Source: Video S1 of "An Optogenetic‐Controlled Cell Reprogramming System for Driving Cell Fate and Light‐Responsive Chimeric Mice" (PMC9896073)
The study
The authors built a blue-light-switched CRISPR/dCas9 system (CRY2PHR/CIBN) to activate chosen endogenous genes. They applied it to mouse embryonic fibroblasts to make induced pluripotent stem (iPS) cells carrying the light switch, then tested directing these cells to other fates.

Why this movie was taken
It is a functional test of cultured mouse iPS-derived cells after neural induction. The cells received dCas9, MCP-VPR and two guide RNAs targeting Neurog2, pulsed blue light (460 nm) for 4 days, and medium without LIF for 8 days, with retinoic acid in the last 4. That these are the illuminated rather than dark cells is inferred. They were loaded with the calcium dye Fluo-4 AM (green, brighter when intracellular calcium is higher) and, per the methods, exposed to 50 mM KCl before imaging. Single panel; spinning-disc confocal, 488 nm excitation; the methods state 5 min of time-lapse. Frame interval and scale are not given, and no clock or scale bar is visible in the frames seen.

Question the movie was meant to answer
How does intracellular calcium signal behave over time in these cells, and does it differ between cells or cell parts?

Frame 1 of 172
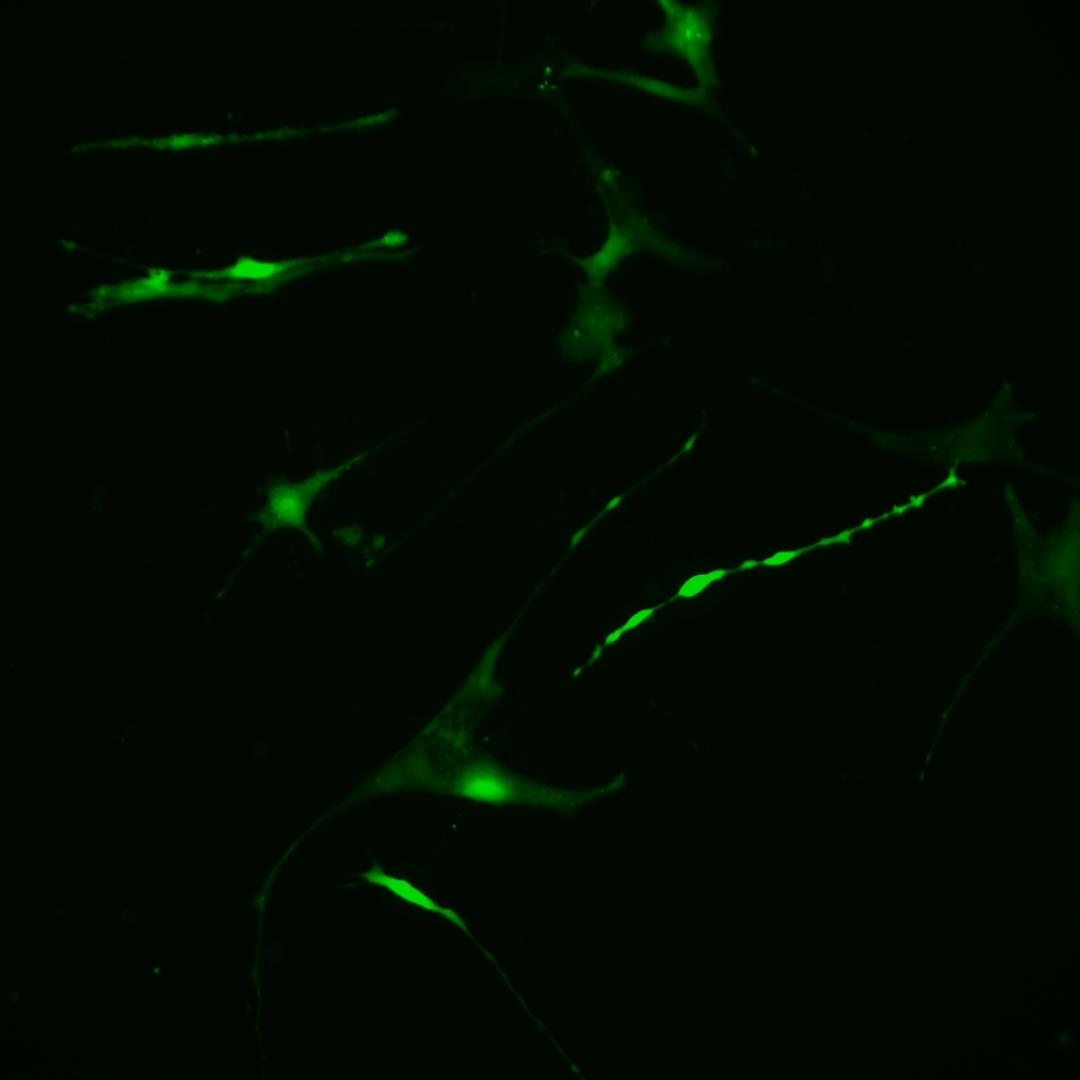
These cultured cells are probably partway from pluripotency to a neuronal fate, with live cytoplasm that has taken up Fluo-4 AM and trapped it after esterases cleaved it. Neurog2, the gene targeted here, is a proneural transcription factor that in other systems drives cell-cycle exit, neurite growth and expression of neuronal channels. In excitable cells, 50 mM KCl depolarizes the membrane and opens voltage-gated calcium channels. Calcium enters, stores may release more, and pumps, exchangers and mitochondria then clear it. The recording tests whether these cells handle calcium this way, and whether they do so together or independently.

The population is mixed in shape. Some cells are slender and bipolar, one with a strongly beaded process, while others are broad and flat but extend long, thin, neurite-like processes. Fluo-4 is brightest in the slender cells and dim in most flat ones. The large flat cell has a bright oval region, perhaps its nucleus or thickest part, and small swellings along one process. The beads could be varicosities or signs of stress.

Because Fluo-4 is not ratiometric, these differences may reflect dye loading or cell thickness as much as calcium. KCl was reportedly added before imaging, so this frame is not necessarily a resting baseline; only changes within each cell will reveal calcium dynamics.

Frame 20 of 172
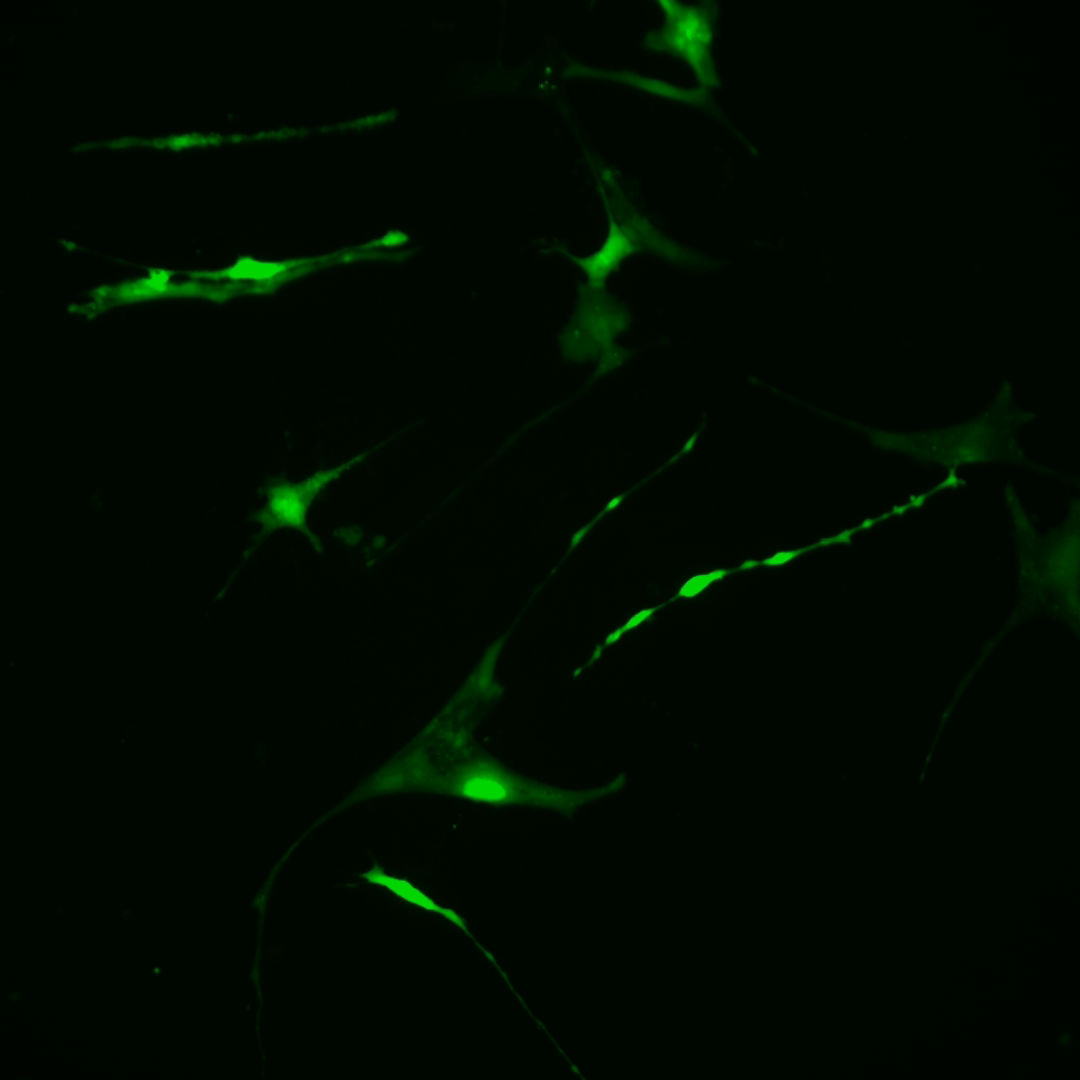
Several of these cells are in a calcium rise that builds over many seconds, and the branched cell leads it. Fluo-4 at its centre climbs by about three quarters, speeding up after frame 11 and reaching its highest value at frame 20, roughly half a minute in if the 172 frames span 5 min. The star-shaped soma, the uppermost soma, the lower of the paired slender cells and the large flat cell's cytoplasm gain about a quarter or less. Prolonged KCl depolarization could do this if calcium entry, perhaps with store release, outpaces pumps and exchangers. The flat cell beside the far end of the beaded process has only now begun to brighten, so the cells do not start together.

The flat cell's oval region brightens and becomes sharply bounded, but it approaches display saturation, so its true rise is hidden. A nucleus is likely: in hippocampal neurons calcium passes freely between cytosol and nucleus [PMC1950097]. Over the same period the thin parts of the beaded cell lose about a quarter of their signal, through falling calcium, dye loss or bleaching, so the rise elsewhere is not a change in illumination. The beads keep their positions and shapes, so beading is not visibly progressing.

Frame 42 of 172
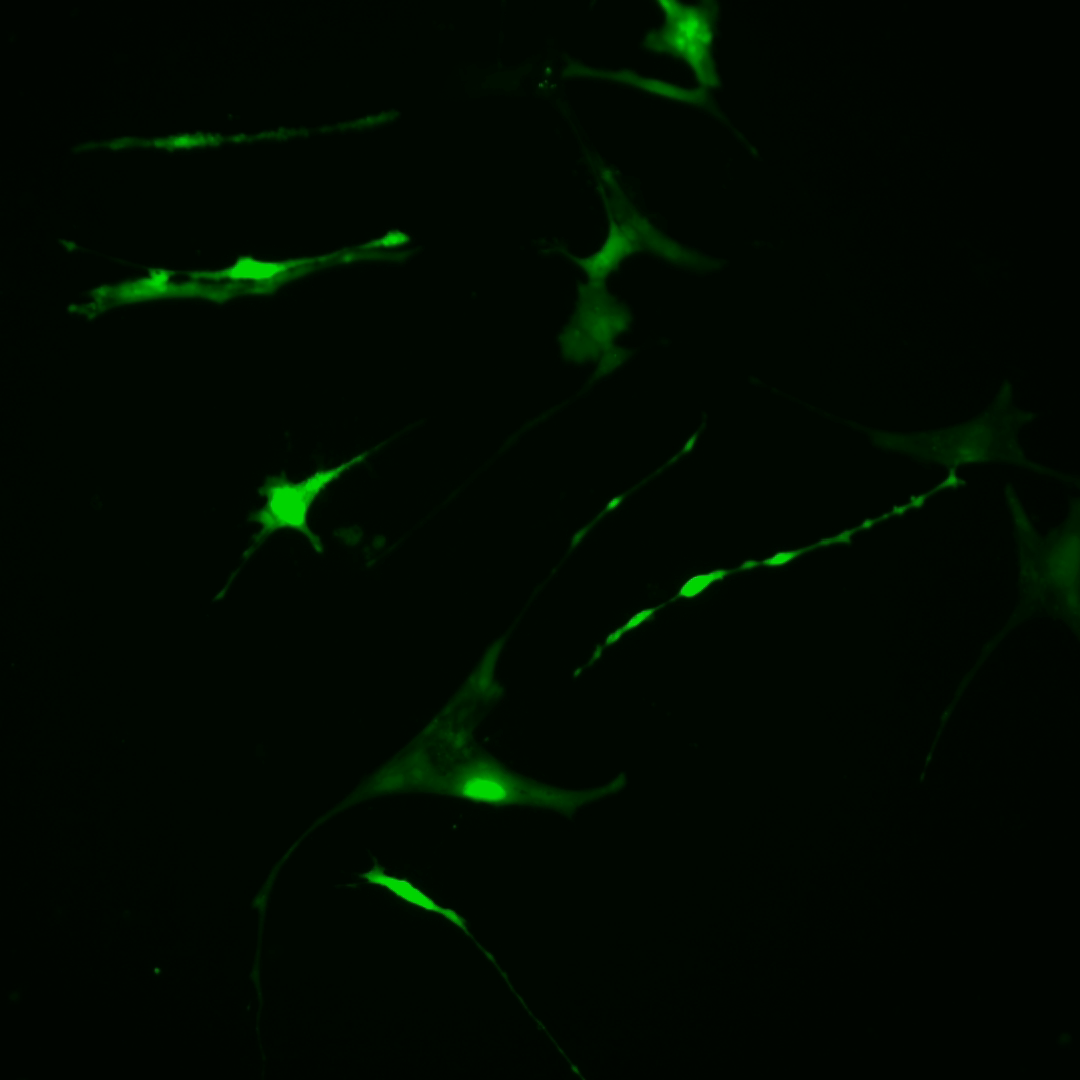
The cells are now diverging, so each seems to set its own calcium balance. The star-shaped cell keeps accumulating calcium: Fluo-4 climbs in the soma until it is near display saturation, nearly doubles in the thick upper process, and reaches the thin lower process only at about frames 39 to 42. Over the same 40 s or so, if the movie spans 5 min, the branched cell's centre loses about 30% while its side arm keeps brightening, and the uppermost soma peaks near frame 35. The large flat cell's cytoplasm starts to fall; its oval region appears steady, but saturation could hide a change. Such opposite courses argue against a field-wide focus or illumination shift.

Faster events appear too. The flat cell beside the beaded process brightens by about half at frame 23, recovers by frame 35 and is rising again at frame 42. The long process of the right-hand edge cell flashes at frame 37 and is back down in the next distinct image, about 4 s later. So some cells make brief, recoverable transients while others sustain a climb. Intermittent channel opening or store release could produce the brief ones. In the star-shaped cell entry is probably outrunning clearance, whereas in the branched cell clearance may be catching up as channels inactivate. The star's fine processes look longer because they are brighter, not because they have grown.

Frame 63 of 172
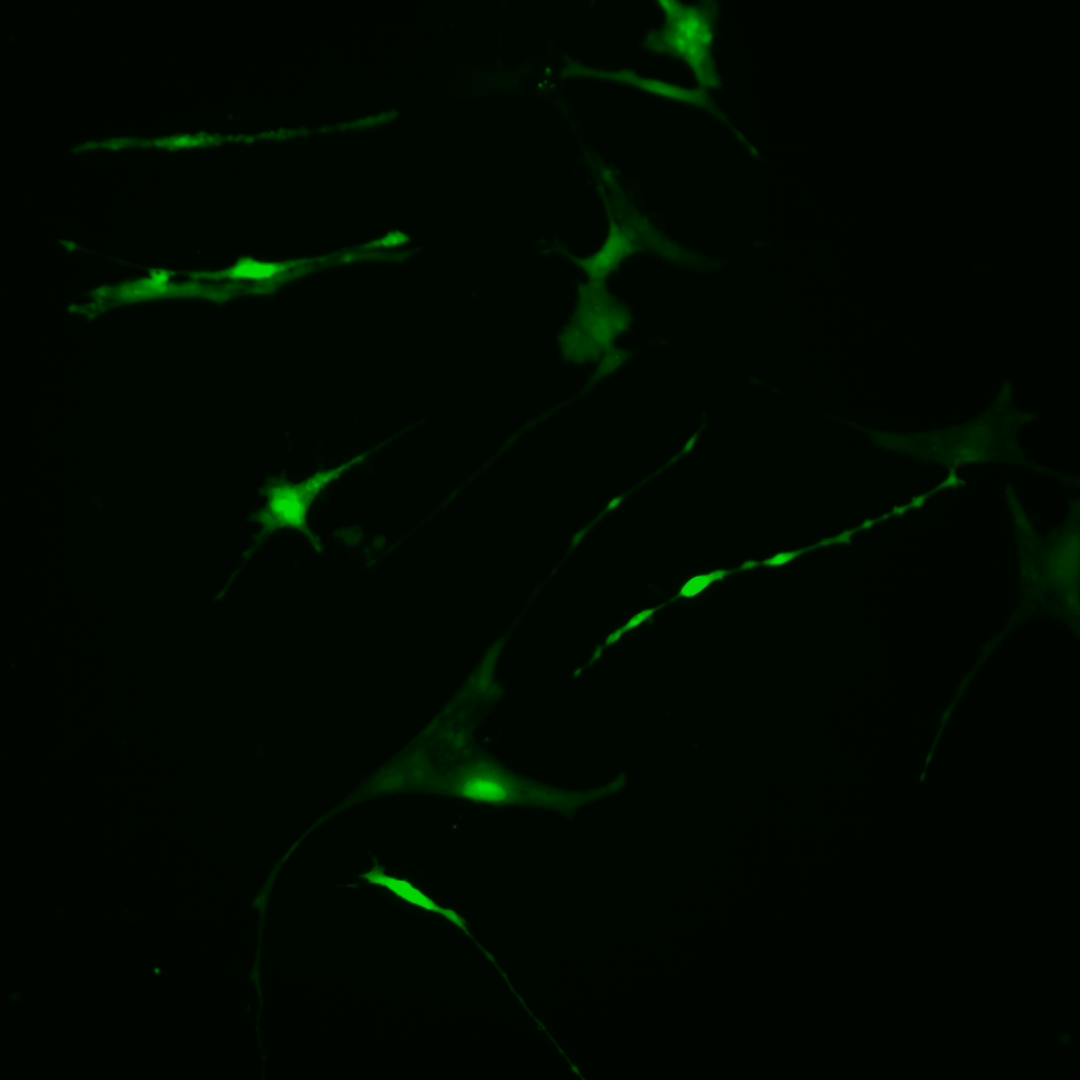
The star-shaped cell has turned from accumulating calcium to clearing it, so its slow rise was reversible. Fluo-4 peaks at frames 44 to 47; in the upper process, which is not saturated, it drops by more than 40% to a low near frame 56 and then edges up slightly. A fall completed in about 20 s, if the movie spans 5 min, fits pumps, sodium-calcium exchange and uptake into ER or mitochondria overtaking a weakening influx. The cell keeps its outline and much of its dye, which weakens the idea of rupture or failing calcium control. The large flat cell's cytoplasm falls by about 30% and its oval region by about 18%; whether the probable nucleus truly lags is hidden by its earlier saturation.

Several neighbours make short local transients of their own. The branched cell's side arm peaks at frame 47 and has recovered by about frame 56. The long process beneath that cell's lower lobe doubles at frame 44 in a single image and brightens again, more weakly, at frames 54 to 56. The edge cell's process lights up at frames 58 to 63 over its shaft and tip, and the uppermost bipolar cell's tail at frame 63. Each rise stays in one process while nearby structures do not change, so calcium entry or store release confined to that process explains it better than a focus shift. In differentiating human midbrain neural cells, spontaneous transients need both external calcium and filled stores to be fully frequent [PMC5671755]. The beaded cell's largest bead stays near saturation, while its thinner parts fade.

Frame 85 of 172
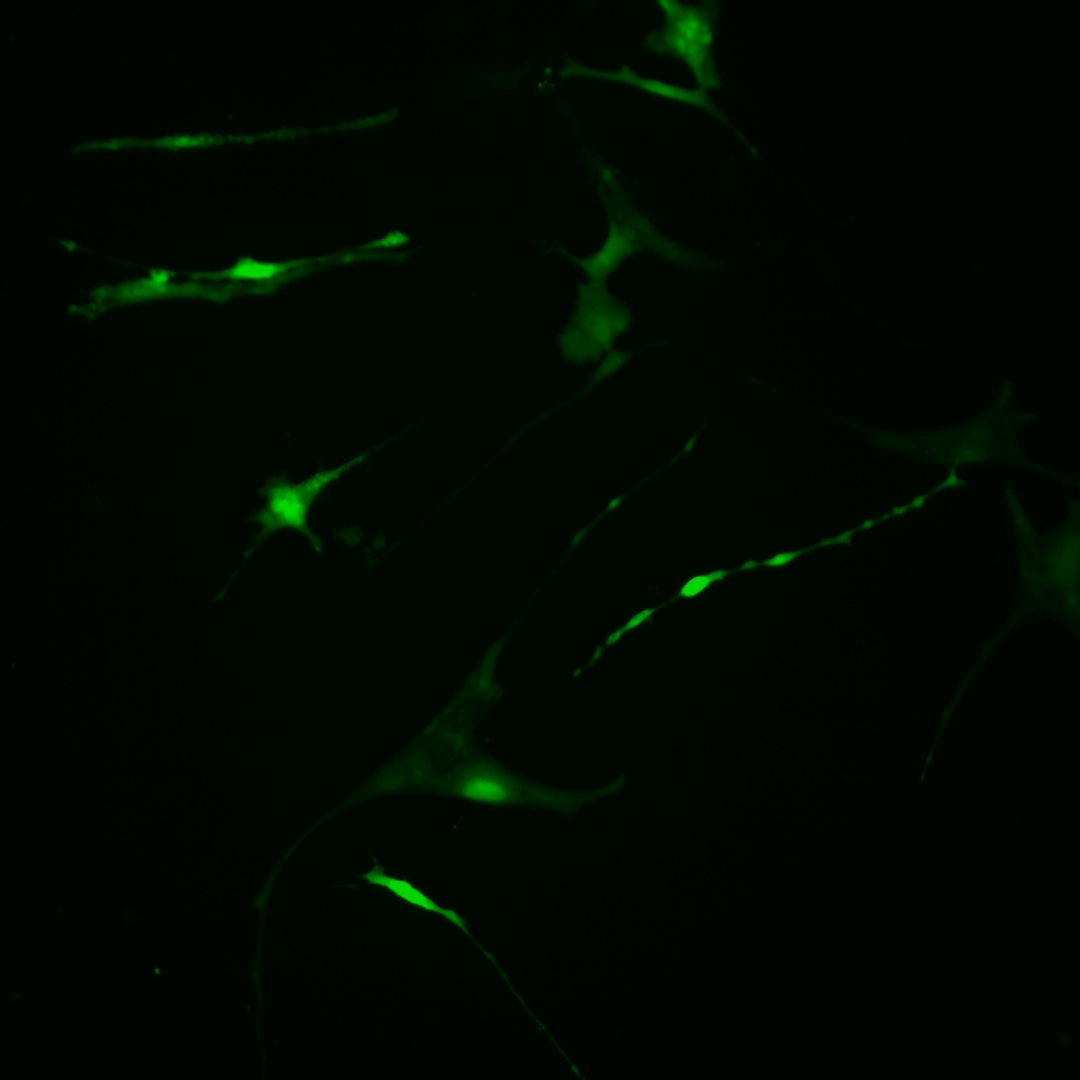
Individual cell processes keep making brief calcium transients while most somata settle. The large flat cell's long curved process nearly doubles its Fluo-4 at frame 66 and is almost back by the next distinct image, while the swellings along it stay in place. The right-hand flat cell's outgoing process rises at frames 66 to 70, and the left end of the topmost slender cell brightens by about a third from frame 63, recovers by about frame 70, and brightens weakly again at frames 82 to 87. Calcium entry or store release is therefore still being triggered locally, even though no large soma-wide rise starts. With one distinct image about every 4 s, if the movie spans 5 min, even shorter events would be missed.

Underneath this, the somata fade at different rates: the star-shaped cell by about 4%, the branched cell's centre by about 16%, and the flat cell's oval region and cytoplasm by about 20% and 17%. Bleaching or dye loss may contribute, but it does not explain the opposite, slow gain of about 10% in two places: the bipolar cell beneath the uppermost soma and the small spindle-shaped body below the branched cell. Rising calcium could do this, although the spindle-shaped body is also drawing into a narrower form and parting from the lobe above it, so its dye may simply be getting thicker. In the beaded cell only the largest bead is near saturation; the others dim without merging or spreading.

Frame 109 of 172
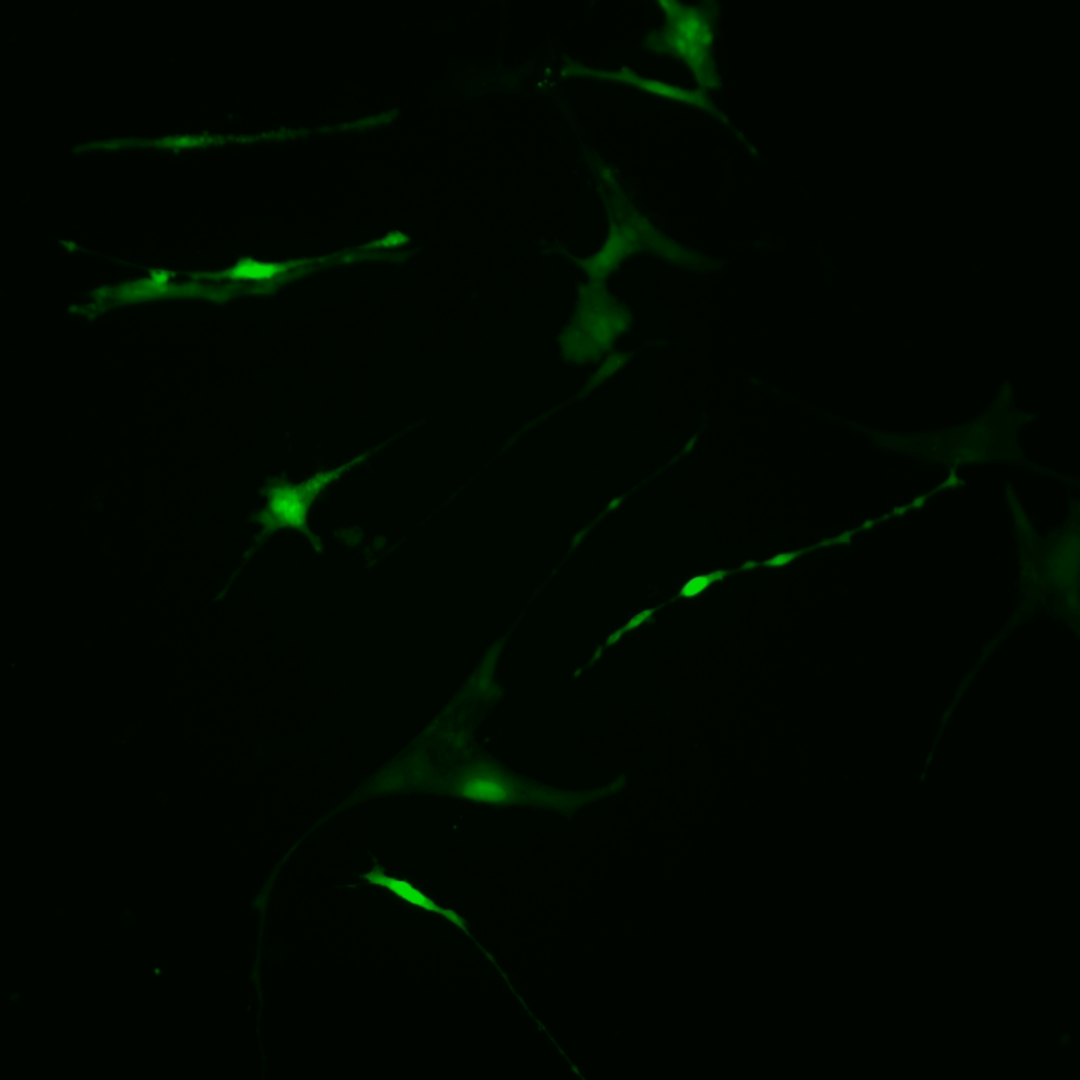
The bipolar cell beneath the uppermost soma now fires a clear calcium transient that appears to travel along it. At frame 87 Fluo-4 in its left arm jumps by about 70%; in the next distinct image, about 4 s later if the movie spans 5 min, the arm is already falling while the soma reaches its peak, and by about frame 97 both have recovered. A rise spreading from arm to soma fits a regenerative wave, from channels or store release, or diffusion of calcium that entered the arm. The very thin, dim cell next to the end of that arm then brightens at frame 97, by about half overall and nearly double in its far half, and decays by about frame 106. The two are neighbours, but a delay of some 15 s does not show that one triggered the other. The branched cell's side arm also rises again, by nearly a fifth, at frames 104 to 109.

Elsewhere the cells decline steadily rather than holding level: the star-shaped soma by about 10%, the branched cell's centre by about 16% and the flat cell's oval region by about 17%, against about 10% in its surrounding cytoplasm. Uniform bleaching would not readily produce the extra loss in the oval, so calcium in the probable nucleus may still be falling, though dye behaviour or slight defocus could add to it. The beaded cell's swellings stay in place as they fade, which argues against rapidly progressing degeneration.

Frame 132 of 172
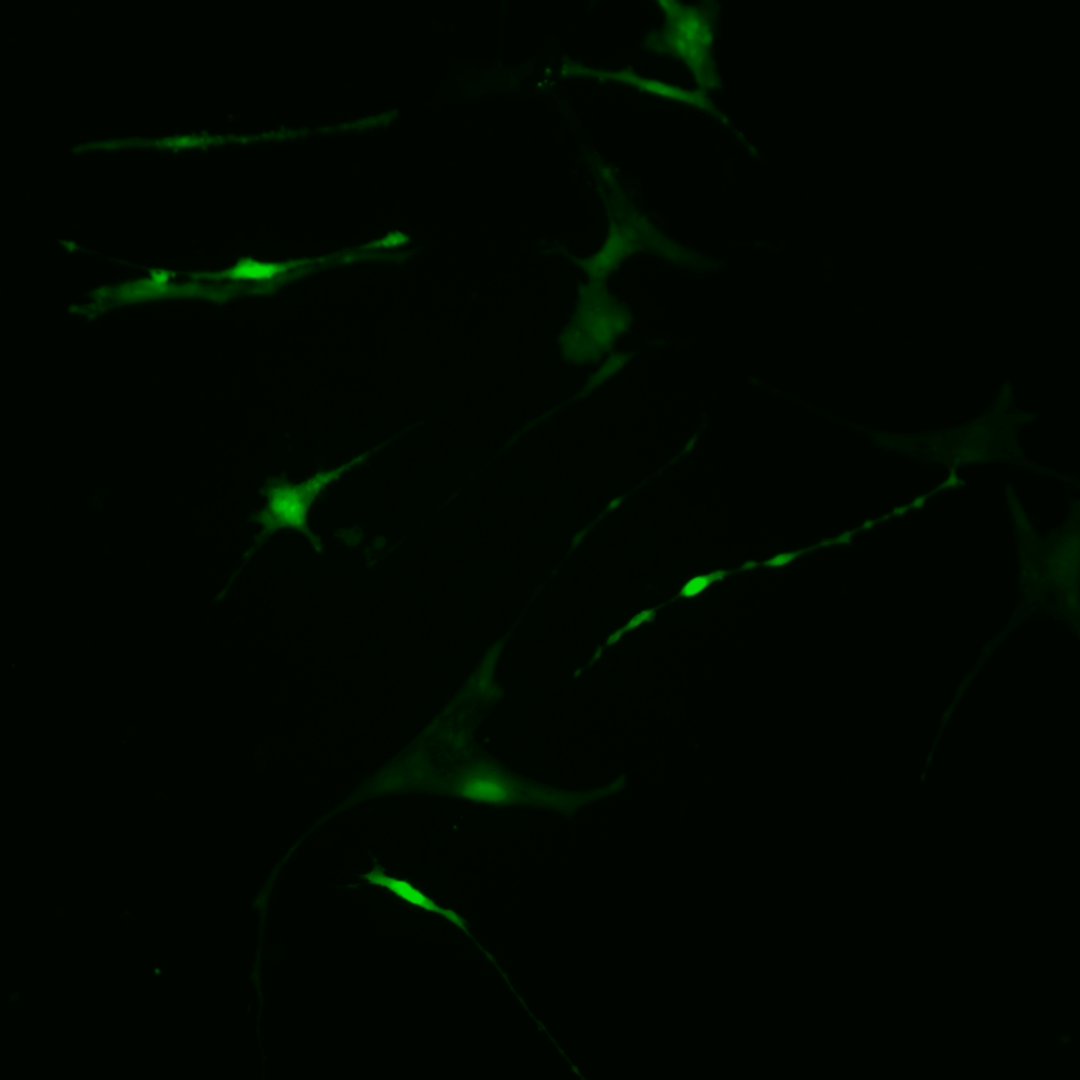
The very thin, dim cell next to the bipolar cell's left arm repeats its calcium transient: Fluo-4 rises from frame 123, peaks at frame 125 about 60% above its starting level and has recovered by about frame 130. That is 28 frames after its first, or about 50 s if the movie spans 5 min. Repetition in the same cell argues for working refilling and release, perhaps from ER stores or through intermittent channel opening, and against a single passive response to KCl. At frame 118 the right-hand edge cell's soma rises by about a fifth and the bipolar cell's left arm by about a quarter, each falling back in the next images. They do so together although they are far apart, but one coincidence does not show coupling.

The star-shaped cell makes no second rise. Its soma falls by about 11% and the flat cell's oval region by about 14%, close to the losses in several unconnected cells, so bleaching or dye loss could account for most of this and the case for continuing nuclear calcium clearance is weaker. The bipolar cell's outline is not static: small bumps appear along its shaft and a bright spot forms at its left end, which could be membrane protrusions or local swelling. One bead in the tail of the beaded cell also gains signal from about frame 128, while its neighbours keep fading.

